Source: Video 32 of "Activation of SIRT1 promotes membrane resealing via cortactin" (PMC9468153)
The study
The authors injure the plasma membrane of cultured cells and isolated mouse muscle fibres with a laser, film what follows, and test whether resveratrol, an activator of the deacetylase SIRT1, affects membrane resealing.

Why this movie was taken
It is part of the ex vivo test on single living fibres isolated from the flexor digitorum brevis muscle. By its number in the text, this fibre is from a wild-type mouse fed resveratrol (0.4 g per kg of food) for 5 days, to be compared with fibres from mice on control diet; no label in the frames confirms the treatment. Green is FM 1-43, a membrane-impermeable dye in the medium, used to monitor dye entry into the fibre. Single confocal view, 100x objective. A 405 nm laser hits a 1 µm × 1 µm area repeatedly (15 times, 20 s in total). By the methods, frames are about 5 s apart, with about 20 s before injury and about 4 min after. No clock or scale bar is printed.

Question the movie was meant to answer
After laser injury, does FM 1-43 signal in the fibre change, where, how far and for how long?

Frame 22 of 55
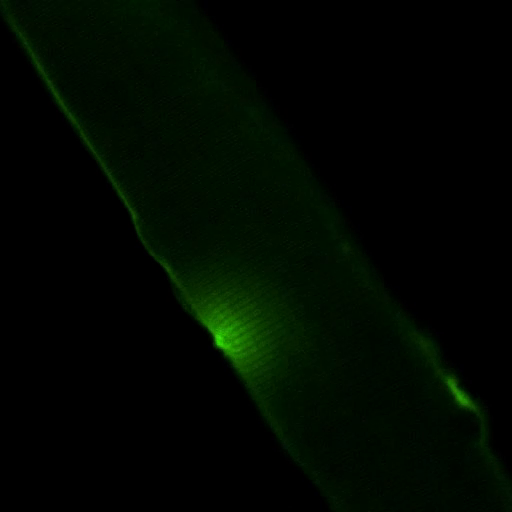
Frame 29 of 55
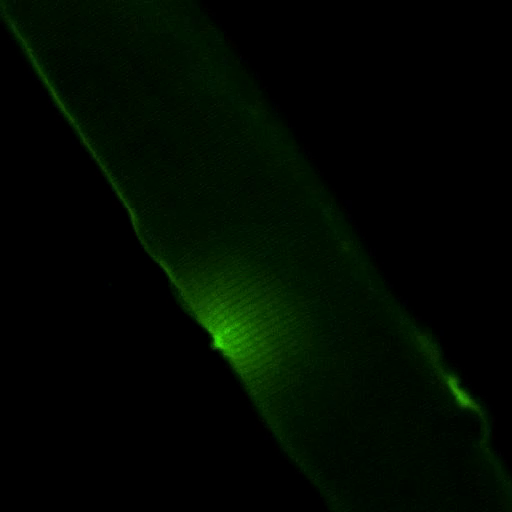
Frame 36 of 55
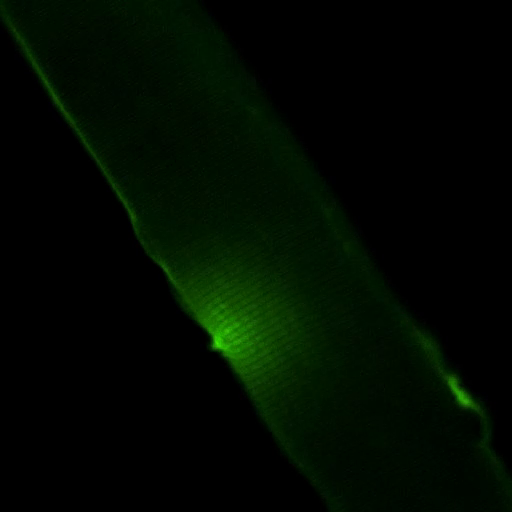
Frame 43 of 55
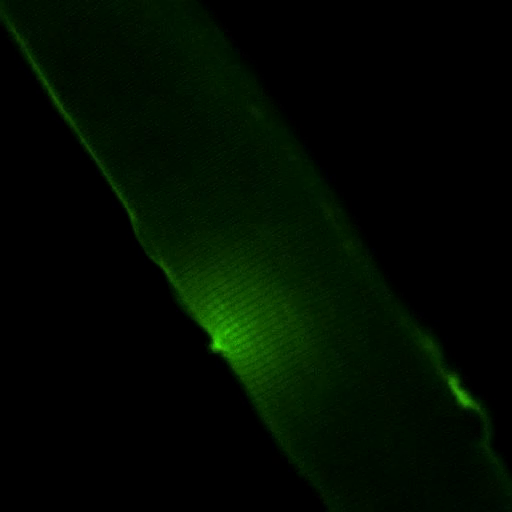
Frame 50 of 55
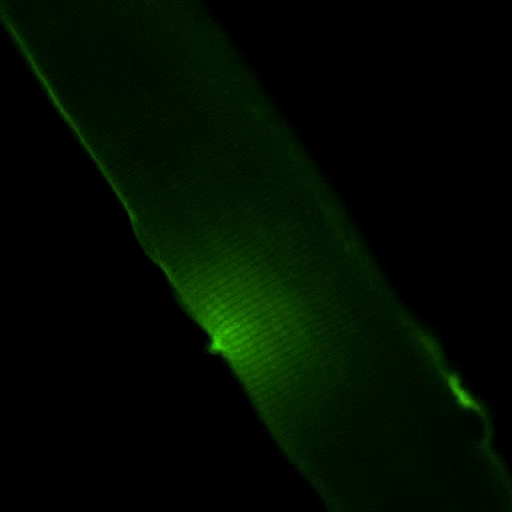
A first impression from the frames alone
A dye-holding nub grows slowly outward from the wound and does not detach. The wounded edge is smooth at first entry. A bump becomes visible around frames 19-22, is distinct by frame 29 and reaches somewhat more than one band spacing by frame 55, with a bright core and a dimmer skirt. It begins about a minute after entry and keeps growing while dye is still coming in. A repair cap that had finished sealing would be expected to coincide with a halt in entry, which is not seen. It could be an incomplete cap, membrane pushed out by internal pressure, or cytoplasm and organelles herniating through an open hole. FM 1-43 cannot tell these apart.

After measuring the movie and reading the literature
Laser-wounded muscle fibre pushes out a growing bump
In one laser-wounded mouse muscle fibre a small dye-filled bump grew outward at the wound while dye signal kept rising; in the one control-diet fibre examined a bump also came to stand above its surroundings, but there mainly because the surrounding edge drew back.

First, what could not be tested. There is no z-stack and no label for repair proteins or cytosol, so neither the cause of the bump nor a contribution from focus can be settled, and there is one fibre per diet.

What is seen: in this fibre a bump grows outward at the laser wound. The edge there was straight before injury. A 2-3 pixel rise appears with the first dye, probably in part glare because it depends on threshold. Clear growth starts about frames 20-24 and reaches 9.3-10.4 pixels above the flanks at frame 55, a little more than one band spacing (7.6 pixels). It is uneven, nearly pausing from frame 33 to 45 at one threshold. The core is bright, the fringe dim, and the bump stays attached. The reader's description holds, apart from the earlier low bump and the uneven pace.

The fibre also widens from 178 to 196 pixels, with the far edge still moving late. That could be swelling or a focus change. Against drift as the sole cause, the flank beside the wound is almost still after frame 36 while the bump gains 2.8-3.8 pixels, precisely at the laser site.

The control-diet fibre only partly agrees. A bump rises to 9.6-12.5 pixels above its flanks and carries a round bleb with a dim lumen, but the flanks recede so far that the bump's tip moves inward by about 10 pixels. Relative height rose in 2 of 2 fibres; true outward growth was seen in 1 of 2.

Signal gain is steady to the end here, and the paper's plots rise to 280 s in all groups. The bump is thus not a sign of finished sealing, as the reader said. Incomplete cap, bleb and herniation remain unseparated.

The structure is of a known kind. The same laboratory reported convex patches and protrusions at laser wounds in C2C12 cells at 4-5 minutes. Annexin A6 blebs erupt from caps in laser-wounded mouse fibres, and caps in human myotubes lie beyond the original membrane. Fig. 7d shows the bump in both diets; the passages searched do not discuss it, and Supplement 2 pages 1-7 were not viewed.

Left as new is one growth curve in one adult fibre during continued dye gain. There is no support for a diet effect. The useful test is bump height against dye gain over all the fibres already filmed.

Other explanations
1) Pressure-driven bleb or herniated cytoplasm through an open hole, about 30% as the main cause. For: continued signal gain, round dim-lumen bleb in the control fibre, widening of the main fibre. Against: no general outward motion in the control. Overlaps with the first explanation; the dye cannot separate them.
2) Focus drift bringing a fold into the plane, about 7% as sole cause; not excluded without a z-stack. For: both edges move out (about 5 and 13 px) and the far edge is still moving after frame 36, so a change of focal plane may continue. Against: the near flank is almost flat after frame 36 while the nub gains 2.8-3.8 px; it sits at the laser site; the edge there was straight beforehand.
3) Brightness or threshold effect, about 3% for the late nub. Likely explains much of the rise at frames 7-12. Background is clipped to 0, so a dim bleb could exist before it becomes visible as dye loads.
4) Surroundings drawing back around a tethered stump: a main contributor in the control fibre (flank recedes about 16 px from frame 18 to 55), not in this one, where the flank moves out.

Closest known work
Nearest by assay: PMC6594621 (opened; same laboratory, nearly the same laser assay): C2C12 controls form a large convex membrane patch and protrusion at the wound 4-5 min after injury (n = 8), lost with SIRT1 inhibition or knockdown. Same: outward bump with FM 1-43 on this time scale. Differs: cultured cells, and read there as good sealing.
Nearest by preparation: PMC9431694 (opened): laser-wounded mouse myofibres form an annexin A6 cap with membranous blebs erupting from the lesion. Differs: annexin label; no curve of growth against entry in the passages read.
PMC8877144 (opened): human myotubes; the cap lies beyond the initial sarcolemma and seems to protrude.
PMC5031802 (opened): zebrafish repair patch exposed to the outside, removed by macrophages.
PMC9468153: the source. PMC7409186: abstract only.
Left as new: only the time course in one adult fibre of a bump growing while dye signal keeps rising.

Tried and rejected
Duplicated or saturated frames in the main movie: none (the control core is near saturation, up to 251). Threshold bloom as the whole cause: rejected for the late nub, kept for the early rise. Focus drift as sole cause: unlikely, not excluded. Fibre shortening as the cause of widening: band spacing constant at 7.6 px from frame 21 on, not measurable earlier; the control's last spacing value (8.5 px) has a weak peak and was not used. Not run: the same height statistic at uninjured sites along the edge; only pre-injury frames served as the null. Corrected on checking: I had called growth linear, thresholds equal within 1 px, and the control's behaviour the same; none of these holds. A diet effect cannot be tested with one fibre each.

